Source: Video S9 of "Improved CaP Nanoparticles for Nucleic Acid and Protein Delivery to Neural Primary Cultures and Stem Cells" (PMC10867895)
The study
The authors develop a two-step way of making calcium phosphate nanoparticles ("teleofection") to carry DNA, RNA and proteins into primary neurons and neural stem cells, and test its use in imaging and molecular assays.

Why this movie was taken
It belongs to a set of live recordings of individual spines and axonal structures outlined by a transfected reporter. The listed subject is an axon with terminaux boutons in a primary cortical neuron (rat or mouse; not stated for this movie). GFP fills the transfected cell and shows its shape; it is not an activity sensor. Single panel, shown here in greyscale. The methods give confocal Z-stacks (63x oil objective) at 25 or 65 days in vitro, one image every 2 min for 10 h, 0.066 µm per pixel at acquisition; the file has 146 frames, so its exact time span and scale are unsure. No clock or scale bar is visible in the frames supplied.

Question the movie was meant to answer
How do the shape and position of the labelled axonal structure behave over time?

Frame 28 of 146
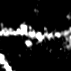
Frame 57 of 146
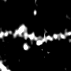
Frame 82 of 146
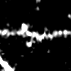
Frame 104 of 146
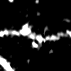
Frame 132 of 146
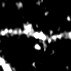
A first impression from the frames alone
The bouton's neck seems to join the shaft at different places, so the base itself may move. Seen: the notes treat the head as swinging on a fixed base, but the visible links do not meet the shaft at one place relative to the outgrowth. The link lies close to the outgrowth's foot at frames 13 and 67, farther along at frames 82 and 96, and clearly diagonal toward the base of the smaller head at frames 112 and 121. At frame 146 it is in between. Inference: the attachment may slide along the axon, the bouton may have more than one fine link, or the link near frames 112-121 may be a process of the smaller head overlapping the bouton. Actin-based membrane flow or changing branch geometry could move a base; drift, projection and noise could also displace a link this thin. If real, it changes the main conclusion that attachment sites are stable while only heads move.

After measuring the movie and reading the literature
The bouton moves; a moving base isn't shown
In one bouton in one movie, the knob drifts along its nerve fibre, but its hair-thin stalk is too faint to tell whether the stalk's root moves too or only seems to.

A terminaux bouton is a swelling on a short stalk beside an axon. The question is whether this one bouton's stalk keeps one root on the shaft. The test that would decide it, tracing the neck in raw Z-stacks, cannot be run here, and the best 2D substitute did not support a moving root.

The pictures described by the first reader are partly there. After registering on the shaft and its blunt outgrowth, 3 of the 7 listed frames have a clear link: frame 67 at x33, frame 82 at x35-37 and frame 121 at x39, between an outgrowth fixed near x27 and a smaller head fixed near x42-43. Frame 96 is moderate, 13 and 146 are weak, and 112 has no direct link; its signal lies toward the smaller head. Only 66 of 146 frames have a link above a modest grey level, and links persist from one frame to the next no more than chance (30 pairs).

What is seen to move is the head: from x32 to x29, back to x32, then to x35-36 around frames 96-104, with little relation to stage offsets. A late change in focus or tilt is not excluded.

The measured insertion shifts by 4 px (95% 2-7; 24 early and 25 late links), as the head does (4.0 px). This cannot be read as sliding. Late heads pasted onto early frames give links at x39, and early heads on late frames at x34; real values are x38 and x34. The apparent root is largely set by where the head lies and by chance grey bridges, especially beside the smaller head, where a pasted head gains a link in 70 of 146 frames.

Some results point the other way. Real frames hold more links than shuffled ones (40% v 17% early, 50% v 33% late), so a real neck is visible at times. The observed shift and scatter are nearer a simulated following root than a fixed one. The swap control is also imperfect, since a frame's own neck was not erased.

I infer that a thin neck, clipped to black in a high-contrast projection, is seen only in fragments (about 70%). True sliding (about 10%) and an overlapping process of the smaller head (about 15%) remain open. The cause of the head's movement is untested.

The source paper reports only 'dynamic movement' in what I read. The nearest opened paper saw no obvious translocation of persistent inhibitory boutons. None of five other movies offers a test. Small bouton movement is ordinary, by established knowledge; the moving base is unproven.

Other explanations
(a) Root truly slides with the head: about 10%. For: the observed 4 px shift is nearer a simulated head-following root (+3 to +4 px) than a fixed one (+1 to +2 px), and observed insertions scatter more (SD 2.4 early, 3.4 late) than simulated fixed ones (about 1). Against: swapped heads give the same shift; false links also inflate scatter; the observed insertion-head correlation within epochs (0.54, 0.67) is below the simulated following root (0.92-0.95, pooled epochs). 
(b) A process of the smaller head overlaps the bouton in some of frames 102-128: about 15%, and the likeliest reading of f112 by itself. For: f112 signal exists only toward x42-45; averages for frames 92-127 fill the space between the two heads. Against: f121 has a distinct diagonal link at x39. 
(c) Two or more fine links: about 5%; no block average shows two separate bridges, but brief ones would be averaged away. 
(d) Stage drift as cause of the head's move: unlikely, since outgrowth and smaller head stay fixed. A change of focus or tilt is not excluded: the shaft at x60 goes from row 34.5 to about 37 late, and the neighbouring dendrite leaves its place after about frame 130.

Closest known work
Nearest opened: PMC3693093 (passages): GABAergic boutons followed for hours in slices; volumes fluctuate, merging and splitting occasional, 'did not observe any obvious translocation of persistent boutons'. Same: hours-long GFP imaging of boutons. Different: inhibitory axons, slices, no stalk insertion measured. What is left as new here: nothing demonstrated; only the unanswered question whether a stalk's root can slide. 
PMC7544189 (passages): motility of dendritic protrusions in cultured cortical neurons over 10 min; dendritic, no root-sliding measure in the passages read. 
PMC3197663 (passages): live imaging of boutons and spines in dissociated culture; passages returned did not address sliding roots. 
PMC12119023: abstract opening only, excitatory terminaux boutons in vivo; not opened. 
Nine searches found no paper tracing a terminaux-bouton stalk's insertion over time; the search covers open PMC titles and abstracts only.

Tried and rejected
1) Insertion-head correlation of 0.77 as evidence of sliding: rejected, since a simulated fixed root also gives about 0.75. 
2) Adjacent-frame persistence of insertion (2.4 v 4.0 px shuffled, p 0.0015, 30 pairs): rejected, since it vanishes once head position is removed (p 0.22). 
3) The 4 px insertion shift as proof of a moving base: rejected, since swapped heads reproduce it. 
4) Block averages to bring out the neck: weak and merging with head rim and smaller head. 
5) Drift as cause of the head movement: not supported. 
The path finder recovers a planted neck in 98-100% of cases, so it is not blind; its false links are too frequent to separate a sliding root from a fixed one. Not run: 3D tracing (no Z-stacks supplied).

